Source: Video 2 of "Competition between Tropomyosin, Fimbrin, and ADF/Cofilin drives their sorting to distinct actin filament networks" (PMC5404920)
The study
The authors rebuild actin networks from purified proteins in a flow chamber, without cells, and use multi-colour TIRF microscopy to study how tropomyosin Cdc8, fimbrin Fim1 and ADF/cofilin Adf1 interact with actin filaments and with one another.

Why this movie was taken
It is part of the basic description of Cdc8 on assembling filaments, with no Fim1 or Adf1 present. The mix contains 1.5 µM skeletal muscle Mg-ATP-actin (15% labelled with Alexa 488) and 1.25 µM fission yeast Cdc8 (concentration of two-chain molecules; cysteine mutant I76C labelled with Cy5). Three stacked panels show the same field: actin (grey, top), Cdc8 (grey, middle) and the merge (bottom; actin green, Cdc8 magenta). The green arrowhead marks the barbed end of one filament; the purple arrowhead points to Cdc8 signal to follow. The printed counter runs from 0 to 79; the caption gives time in seconds, but it matches the frame count and the methods give 2.5 or 5 s intervals, so the timing is uncertain. The caption mentions a 5 µm scale bar, not visible in the frames supplied.

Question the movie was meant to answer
Where and how does Cdc8 signal appear on an actin filament, and how does it change over time?

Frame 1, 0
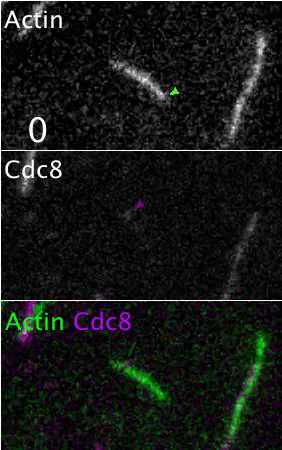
Actin monomers are polymerising here into polar, two-stranded filaments, with no cell and no competing binding protein present. At 1.5 µM, Mg-ATP-actin should add mostly at the fast-growing barbed end. Cdc8 is a two-chain coiled coil that lies along the filament and spans several subunits. In other work, single tropomyosins bind actin weakly, but end-to-end contacts between neighbours stabilise them as continuous cables. Loading should therefore be cooperative, with a slow first binding step followed by faster extension from the molecules already bound. The experiment asks where those first molecules land and how the coat spreads while actin keeps growing.

The filaments are at different stages of loading. The short central filament, with its barbed end marked, is almost bare, and its only hint of Cdc8 is a faint patch toward the pointed end, near the second arrowhead. That patch may be an early nucleus of the coat, though it barely exceeds background. The longer neighbour carries Cdc8 along much of its length but not at one tip, which is probably newly grown actin that Cdc8 has not yet reached. The filament at the field's edge has the strongest Cdc8 signal. One frame cannot show growth or spreading direction.

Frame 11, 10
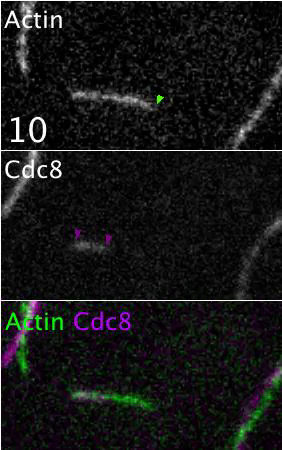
Cdc8 has moved from a doubtful first contact to a growing coat on the central filament. The faint patch near the pointed end, probably a true nucleus, lengthens into a continuous segment covering roughly 40% of the actin. No separate patches appear elsewhere on this filament, which fits rare nucleation followed by extension through end-to-end contacts. The segment's edge facing the barbed end advances, while its other edge, at first slightly inside the pointed tip, now lies close to it. Cdc8 therefore probably spreads both ways, though the filament swings between the actin and Cdc8 exposures, so the tip alignment is uncertain.

Actin keeps polymerising, and the filament is about a fifth longer. The barbed-end stretch remains bare and has not clearly shortened, so new actin is probably being added there about as fast as the Cdc8 front advances. Older actin near the pointed end has simply had longer to capture Cdc8, although a nucleotide-state preference cannot be excluded.

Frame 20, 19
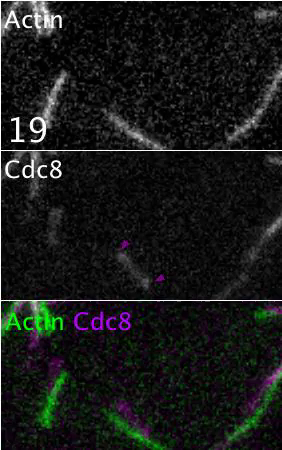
Cdc8 keeps extending from its one existing segment on the central filament rather than starting new ones. The segment lengthens by about a third, stays continuous, and no second patch appears on the bare actin. This strengthens the case that nucleation is the rare step and that end-to-end contacts favour adding molecules to an existing cable.

Actin elongates as well, by roughly 15% before its barbed end leaves the field at clock 19. Until then the bare barbed-end stretch stays about the same length, so polymerisation still nearly matches the advance of the Cdc8 front, and coverage rises only slightly, to just under half. Filament swinging between exposures prevents a reliable test of growth at the pointed-end side.

The segment gains length but not clear brightness, and remains dimmer than the filament at the field's edge. It may be a cable along only one side of the two-stranded filament, although depth in the TIRF field could also lower its signal. A nearby mobile filament is also only partly coated.

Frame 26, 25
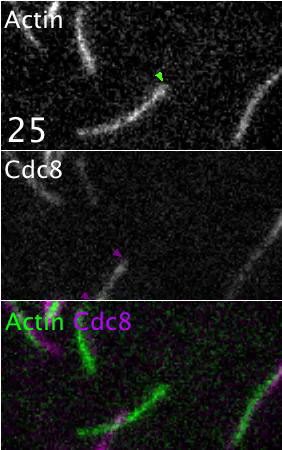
Cdc8 goes on extending its single segment on the central filament, but slowly. The segment lengthens by roughly a fifth to a quarter by clock 24, while actin adds subunits more modestly, a change close to the measurement scatter. Coverage is now about half or slightly more, and the barbed-end half stays bare with no second patch. The front is therefore still about keeping pace with barbed-end growth.

At clocks 20 and 22 the filament barely moves between exposures, and Cdc8 lies essentially flush with the pointed tip. This settles the earlier doubt: the cable has probably run out of actin on that side, leaving only its barbed-end-facing edge to extend. At clock 25 the filament swings again and its Cdc8 partly leaves the field, so the small overlap in the merge is a crossing, not the true coat.

The edge filament keeps a brighter Cdc8 stretch beside a dimmer one. That could mean cables on two strands versus one, although filament depth could also contribute.

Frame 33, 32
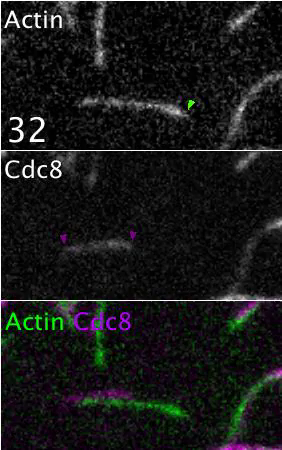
Cdc8's single cable on the central filament keeps lengthening toward the barbed end, now apparently a little faster than actin adds subunits. Between clocks 28 and 31 the Cdc8 segment grows by roughly an eighth, and by clock 32 perhaps by a quarter, while actin gains only about 5%. Coverage rises from just over half to nearly 60%, or somewhat more at clock 32. The bare barbed-end stretch may therefore have begun to shorten, though the last step rests on one frame of a swinging filament. Slower actin addition, perhaps from monomer depletion, could explain that, but the movie does not measure it.

No second patch appears on the bare actin, so extension still outpaces new nucleation. Cdc8 seems to overhang the pointed tip at clock 32, yet sits slightly inside it at clock 30; movement between exposures explains both, not Cdc8 assembling beyond actin.

A neighbouring mobile filament shows a small Cdc8 patch near one end from clock 28, possibly a separate nucleus, but its faintness and motion leave this open.

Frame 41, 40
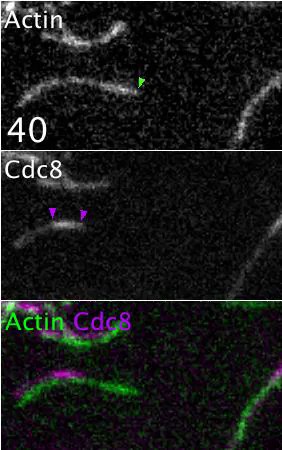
Cdc8 now appears to load a second cable alongside the first on the central filament. At clock 33 a short, clearly brighter stretch appears within the dimmer coat, near its barbed-end-facing edge, and by clock 40 it has nearly doubled in length. It persists through different filament bends without a matching rise in actin signal, so depth is an unlikely cause. The simplest reading is that the dim coat occupies one side of the two-stranded filament, and a separate nucleation has started on the other. Its start away from the oldest actin suggests that nucleation is not set by filament age alone.

The bright stretch seems to lengthen mainly toward the barbed end, while its other edge stays roughly put and leaves the pointed-end portion dim. Meanwhile actin elongates by about 15–20% and the barbed-end stretch stays bare, so the shortening suggested at clock 32 was probably not real: the first cable's front merely keeps pace or lags slightly.

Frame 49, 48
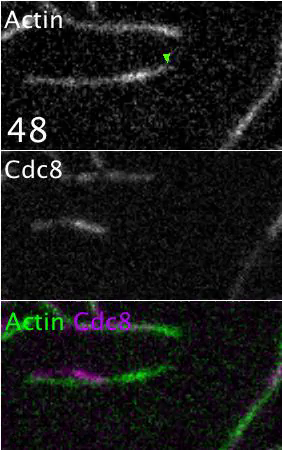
Actin now outpaces the Cdc8 coat on the central filament. The barbed end gains perhaps 10-15%, while total Cdc8 length changes no more than measurement scatter. The bare stretch therefore lengthens by about a fifth to a quarter, and coverage slips from just under 60% to about half to 55%. Actin is bright in that stretch at clock 48, so missing Cdc8 reflects real lack of binding rather than actin leaving the TIRF field.

The probable second cable persists, with the step in Cdc8 brightness surviving opposite filament bends. It lengthens little, if at all. Its barbed-end-facing edge coincides with the coat's front, so the two cables probably end close together, below what this resolution separates. The dim pointed-end portion does not clearly shorten, so extension that way is slow or blocked, perhaps by a poorly matched junction.

No new patch appears on the fresh actin. The neighbouring filament likewise has a Cdc8-poor tip at clock 48, consistent with coats lagging polymerisation.

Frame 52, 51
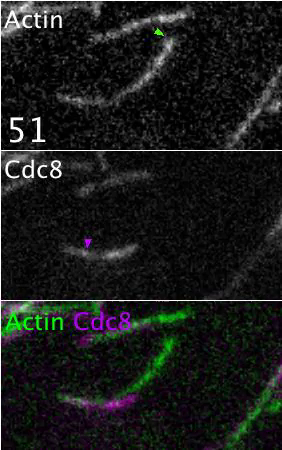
Neither the actin nor the Cdc8 coat lengthens beyond measurement scatter over this short interval. The coat still covers about half of the central filament, and no patch appears on the bare barbed-end stretch. The clear lag at clock 48 therefore persists without visibly widening.

The bright stretch, probably the region with cables on both sides of the filament, stays next to the coat's front at about the same length through several bends. Its other edge still does not invade the dim pointed-end portion, which fits slow or blocked extension that way.

At clock 51 a second-cable nucleus may be forming within that dim portion, where the authors' arrowhead marks a tiny Cdc8 spot roughly a third of the way from the pointed end to the front. Binding on the unoccupied side there would leave a gap between two cable segments. The spot barely exceeds the coat's graininess and touches the arrowhead, so it needs to persist or lengthen before it counts as nucleation.

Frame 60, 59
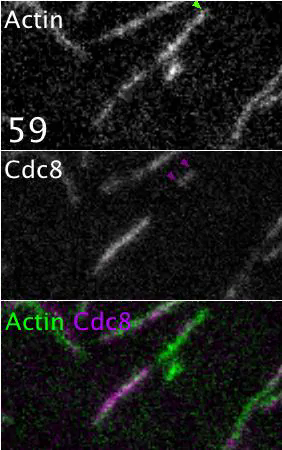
Cdc8 nucleates twice more on the central filament. The doubtful spot at clock 51 was real: from clock 52 it is a short bright stretch within the dim pointed-end coat, and it lengthens until the gap to the older bright stretch closes by about clock 58. The coat is now almost uniformly bright, except perhaps at the pointed tip. This strengthens the two-strand reading: a second-strand cable was probably completed by two separately nucleated segments meeting, though a small misfit gap could lie below the resolution.

A faint Cdc8 spot also appears at clock 55 on the formerly bare actin, a little behind the barbed end. It persists and lengthens by clock 59, so binding does not require old actin or contact with the existing coat. Its dimness fits a single cable.

The main coat's front barely advances while actin gains perhaps 5–10%. At clock 59 actin dims near that front, but the filament was continuous at clock 58, so a break cannot be distinguished from loss of TIRF signal.

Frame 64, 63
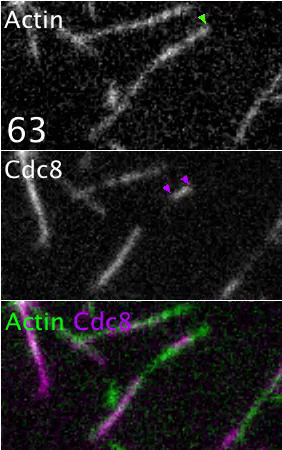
Cdc8 now probably loads the second strand of the new segment near the barbed end. The segment stays with the filament through several swings, with bare actin on both sides, so it is a true independent nucleus rather than a passing filament. Its signal was at the level of a single cable through clock 59, then climbs at clocks 60-61 and by clock 63 is nearly double, matching the main coat. The rise holds in every later bend, so depth is an unlikely cause, and the authors now mark the segment with the arrowhead shade they used for the earlier brighter stretches. The segment lengthens only slightly, and the bare gap to the main coat stays open.

The main coat's length is unchanged within scatter and its signal remains nearly uniform, so the second strand stays filled while the front hardly advances. Actin gains at most a few percent.

The filament is continuous at clocks 61 and 63, so the dimming at clock 59, repeated at 62, was the bare stretch leaving the TIRF field, not severing. A short, compact actin piece that arrived at clock 59 drifts against the coated part. The strongly coated filament appearing at clocks 62-63 has probably drifted in already loaded.

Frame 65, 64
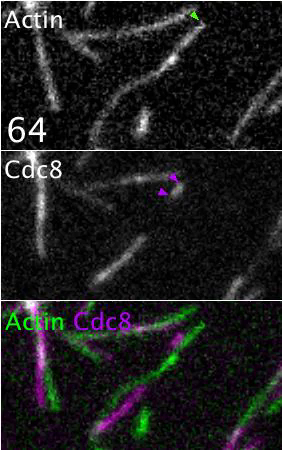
Neither actin assembly nor Cdc8 loading measurably advances on the central filament over this single step. The actin runs unbroken from the pointed end to the barbed end, and Cdc8 still forms two separate segments with bare filament between them. The near-barbed-end segment looks shorter and rounder, but one frame of a swinging filament is not evidence that Cdc8 is unbinding. The coat lies beside the actin in the merge because the filament moved between exposures, not because the cable detached.

The strongly coated neighbour now shows actin along nearly the same length as its Cdc8, which confirms a filament beneath the coat. A short, mobile actin piece shows no matching Cdc8. It may be a young filament still awaiting nucleation, although it could have moved away before the Cdc8 exposure.

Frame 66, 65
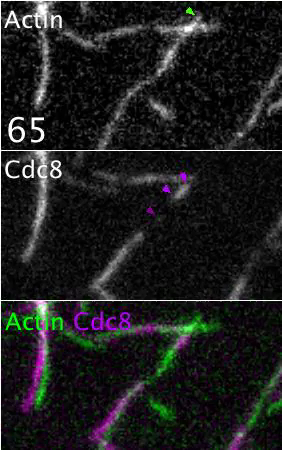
Cdc8 shows no measurable extension on the central filament over this step, but a third nucleation may be starting. The authors add an arrowhead on the bare actin between the main coat and the near-barbed-end segment, just ahead of the coat's front. Any Cdc8 there is still indistinguishable from background, so it must persist or lengthen before it counts as a nucleus. If it does, this gap will be filled from a new site as well as by the slow-moving front.

The near-barbed-end segment is elongated again, so its compact shape at clock 64 was probably filament motion rather than Cdc8 unbinding. The main coat stays nearly uniform and its length is unchanged within scatter. Cdc8 appears to bend sharply at the pointed end, which probably reflects a second coated filament meeting or crossing there.

The short, mobile actin filament again lacks matching Cdc8 nearby. This strengthens the case that it is truly uncoated, consistent with slow nucleation on a short filament.

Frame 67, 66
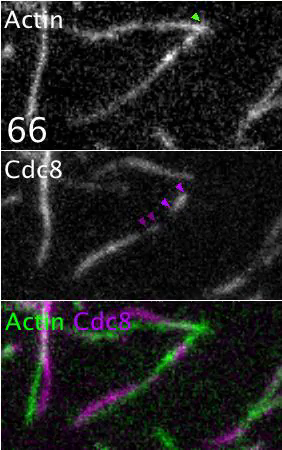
Cdc8 has probably nucleated for a third time in the bare stretch of the central filament. Just ahead of the main coat's front, where only background showed at clock 65, there is now a short, dim Cdc8 segment, with the authors' paired arrowheads marking its extent. A faint dip separates it from the coat, favouring a new nucleus over extension of the front, which has barely moved for many frames. The dip is close to the resolution limit, however, so one of the coat's two cables running ahead remains possible. The segment's dimness fits Cdc8 on a single strand.

Most of the actin between it and the near-barbed-end segment stays bare, and that older segment and the main coat keep their lengths within scatter. The coat's pointed end now lies free without the sharp bend, supporting a crossing filament at clock 65. The short, mobile actin filament still lacks detectable Cdc8.

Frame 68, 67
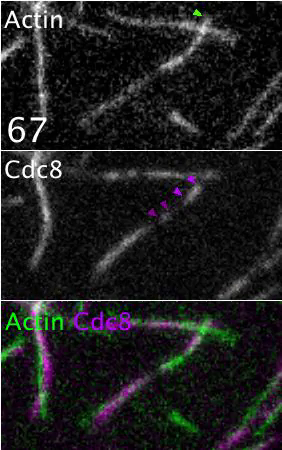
Cdc8's third nucleus on the central filament holds. The short, dim segment persists just ahead of the main coat, moves with the filament, and is now separated from the coat by a clearer dip in signal. This strengthens independent nucleation over one cable of the coat simply running ahead. The segment has not measurably lengthened in this single step, and neither the main coat nor the near-barbed-end segment changes beyond scatter. Its peak already equals that of the early dim coat, so the new nucleus is probably a short single-strand cable of several Cdc8 molecules rather than one or two just bound. Most of the actin between it and the near-barbed-end segment remains bare.

The neighbouring filament that crosses near the barbed end carries Cdc8 as a longer stretch plus two short patches, with weak signal between them. It too may be filling from several nuclei, although uneven depth in the TIRF field could also break up the signal. The short, mobile actin filament still shows no matching Cdc8.

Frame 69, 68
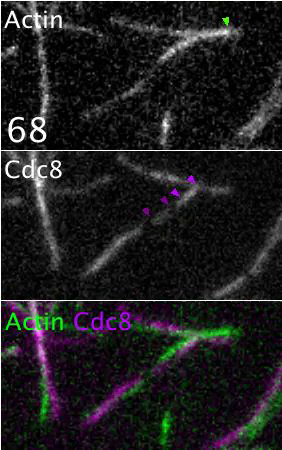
Cdc8 now appears to extend from the third nucleus on the central filament. The dim segment ahead of the main coat is longer than at clock 67, perhaps by a third to a half, mostly toward the near-barbed-end segment, so the bare actin between those two has narrowed sharply. The authors' paired arrowheads also stand further apart. A dip still separates the new segment from the main coat, which supports independent nucleation. Once seeded, the cable probably lengthens by end-to-end addition, but one step on a swinging filament needs confirmation. The main coat's front has not measurably moved.

The filament's barbed-end stretch now lies against the crossing neighbour, so actin growth there cannot be measured. That neighbour's two Cdc8 patches are no longer distinct, so uneven TIRF depth may explain them better than separate nuclei. The short, mobile actin filament still lacks detectable Cdc8.

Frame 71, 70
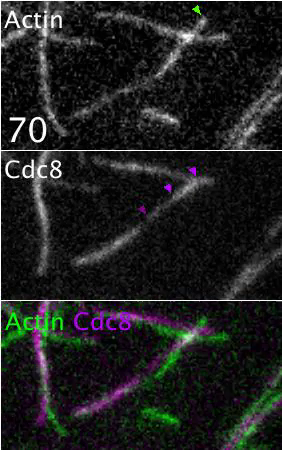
Cdc8's third segment now appears to have met the near-barbed-end segment on the central filament, closing the bare actin between them. Both were still faintly distinguishable at clock 69. By clock 70 the signal runs on between them, and the authors now mark their junction with a single arrowhead. This supports the extension suggested at clock 68: separately seeded cables lengthen until they meet, although a gap of a few subunits would be invisible here.

The merged stretch keeps a step in brightness, dim in the newer part and brighter in the older. That fits one strand versus two, but part of the brighter end overlaps the crossing neighbour. A narrow dip still separates the new segment from the main coat, whose length is unchanged within scatter.

The barbed end now projects past the crossing as a short tip without clear Cdc8, probably recently added actin. The short, mobile actin filament also remains uncoated.

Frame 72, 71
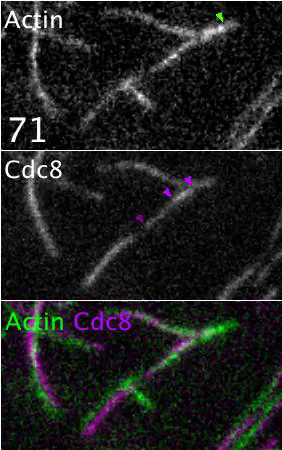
Cdc8's joined segments on the central filament hold together: its signal still runs unbroken from the third nucleus into the older near-barbed-end segment. This second frame supports the meeting seen at clock 70. The step from dim to brighter Cdc8 also persists, with part of the brighter stretch now clear of the crossing, so overlap alone does not explain it. One strand versus two remains the likely reading.

A narrow dip still separates this stretch from the main coat, whose front has not measurably moved. Actin also looks weak near the dip, so filament depth may exaggerate the gap.

The short, mobile actin filament now touches the central filament in a T shape, still without matching Cdc8. It was free at clock 70 and the mix contains no branching factor, so this is probably a chance contact, not a branch. The neighbour now lies along the barbed-end stretch, so the Cdc8-poor actin beyond the coat cannot be assigned to either filament.

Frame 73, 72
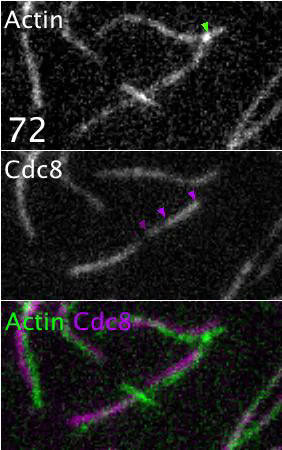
Cdc8's stretch on the barbed-end half of the central filament can now be read on its own, because the neighbour's Cdc8 has separated from it. The joined segments remain continuous, and the step from dim to brighter signal persists without any overlap, so it reflects different Cdc8 loading or filament depth, with one strand versus two still the likelier reading. A narrow dip still divides this stretch from the main coat, and neither lengthens beyond scatter.

Cdc8 stops just short of the barbed end, leaving a little bare actin that was probably added recently, though movement between exposures limits this. The neighbour carries Cdc8 to its own tip, so the projecting tip assigned to the central filament at clock 70 may instead have been the neighbour's.

The short, mobile actin filament now crosses the central one, protruding on both sides. That rules out a branch and supports chance contact. It still lacks Cdc8 beside well-coated filaments, consistent with slow nucleation.

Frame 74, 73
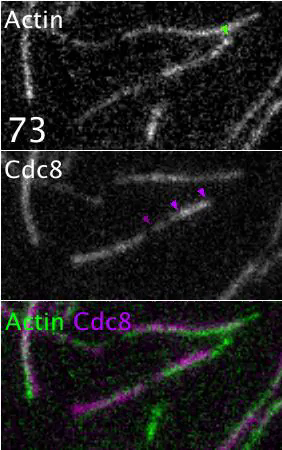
Neither actin assembly nor Cdc8 loading advances beyond scatter on the central filament over this step. Cdc8 still stops short of the barbed end, leaving somewhat more than a tenth of the filament bare. That bare tip persists as the filament changes its bend, so it is probably actin added faster than Cdc8 can coat it, although movement between exposures makes its length uncertain. The joined segments stay continuous and keep their dim-to-bright step.

Actin itself dims to about half where Cdc8 dips between the main coat and the third nucleus. The two sides stay in line, so this stretch has probably lifted partly out of the TIRF field rather than severed. Depth does not explain the Cdc8 gap away, though: it has been just as deep in frames where actin there was much brighter. A short bare stretch of actin therefore most likely still separates the cables on its two sides.

The short actin filament has come away and rotated freely, which confirms that it touched the central one by chance. It still carries no detectable Cdc8, as expected if nucleation is slow.

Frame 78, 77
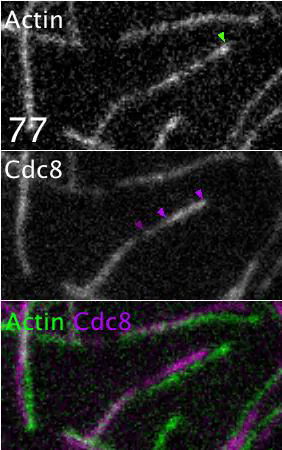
Cdc8 extends again at the barbed-end side of the central filament. The brighter stretch is roughly a fifth longer over clocks 75-77 than over the preceding steps, mainly because its barbed-end-facing edge moves outward along the bare tip. The step where it meets the dim single-level segment stays at the same distance from the main coat within scatter, and the dim portion does not clearly shorten. The authors' arrowheads move apart in both directions, so a little addition toward the pointed end cannot be excluded. The lengthening persists through several filament bends, so depth is an unlikely cause. The simplest reading is that Cdc8 adds end to end onto both cables as they follow the barbed end.

Actin adds no measurable length, so the bare tip probably shortens slightly. The filament is continuous again where it dimmed at clock 73, confirming that it had not severed, yet the Cdc8 gap between the main coat and the third nucleus's cable remains. Neither side is closing it.

The short uncoated filament touches and leaves again, while the pointed end meets another coated filament, probably by chance.

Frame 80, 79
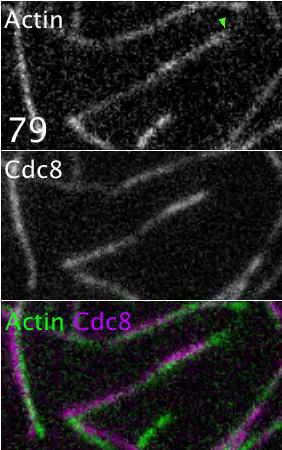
Cdc8 on the central filament changes little in these last steps. The brighter stretch near the barbed end keeps the length it had reached by clock 77 and may gain slightly more at its barbed-end-facing edge in the final frame, a change near the measurement scatter. A dim portion still lies between it and the main coat, probably actin with Cdc8 on only one of its two strands, and the narrow gap beside the coat is still open.

Actin growth is also within scatter, and the barbed tip stays bare over roughly an eighth of the filament, the part Cdc8 has yet to reach. The pointed end separates from the other coated filament at clock 78 and meets it again at clock 79, so this is chance contact, not end-to-end joining.

Over the movie, Cdc8 has come to cover most of this filament from several separate nuclei, whose segments lengthened and in most places met, probably strand by strand. The short actin filament remains without detectable Cdc8, which supports nucleation as the slow step.

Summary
Actin polymerises into polar, two-stranded filaments, and Cdc8 coats them through rare nucleation followed by end-to-end extension, which is known to stabilise tropomyosin cables in other work. On the central filament, a faint Cdc8 patch near the pointed end (clock 0) lengthens into one continuous, dim segment covering about half the actin by clock 25, its front roughly keeping pace with barbed-end growth. A brighter stretch, about twice as strong, appears within the coat (clock 33) and a second at clocks 51–52. They meet by about clock 58, probably filling the second strand. From about clock 40 the coat's front nearly stalls while actin grows on. New Cdc8 nuclei appear on bare actin near the barbed end (clock 55), where the signal doubles at clocks 60–63, and just ahead of the coat (clock 66). Their segments join at about clock 70, and the joined stretch extends toward the barbed end at clocks 75–77. By clock 79 Cdc8 covers most of the filament, except a short barbed-end tip and a narrow gap ahead of the main coat.

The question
The movie answers this partly: clearly for the pattern, less so for the mechanism. Cdc8 starts at a few separate sites, first near the pointed end (clocks 0–10), later within the existing coat (33, 51–52) and on bare actin (55, 66). Segments lengthen and meet (58, 70), while newly grown barbed-end actin stays bare longest (40, 79). Extension toward the barbed end is clearest, early and again at clocks 75–77; extension toward the pointed end is slower, seen within the main coat after clock 51. Two signal levels in a ratio of about two suggest loading on one strand, then both; similar levels of muscle tropomyosin were read that way (PMC6287813), but the strands are not resolved here. The companion movie at several Cdc8 concentrations shows sparse patches at 1 µM and nearly complete coats at 2.5 µM, as cooperative loading predicts. One filament followed closely, swinging between exposures, with uncertain timing, gives no reliable rates or site preference.

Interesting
1. The main coat's front nearly stalls after about clock 40, although bare actin lies ahead, and the gap between it and the third nucleus's cable stays open from clock 66 to the end. A misfit of a few subunits would be too small to see (PMC6287813), so it does not easily explain a visible gap. A local filament defect or limited free Cdc8 could, although other segments still extend. The stall and gap are fairly certain, the cause is not. Test: track many fronts at several Cdc8 concentrations, with filaments held straight.

2. Second-level Cdc8 starts three times on already coated actin (33, 51–52, about 60), the last only five counts after that segment nucleated, while the bare half gains no visible nucleus until clock 55. A cable on one strand might promote binding opposite it, or older actin might favour binding. Muscle tropomyosin was reported to nucleate randomly on both sides (PMC6287813), and confidence is low with so few events. Test: compare nucleation rates per length on bare and singly coated actin of known age, counting molecules by stepwise photobleaching.

3. A short actin filament arrives at clock 59 and shows no detectable Cdc8 when it lies clear of the central filament, through clock 79, beside coated neighbours. Few sites, youth or chance could explain it. The absence is fairly secure, the cause a guess. Test: measure waiting time to first binding against filament length and age.

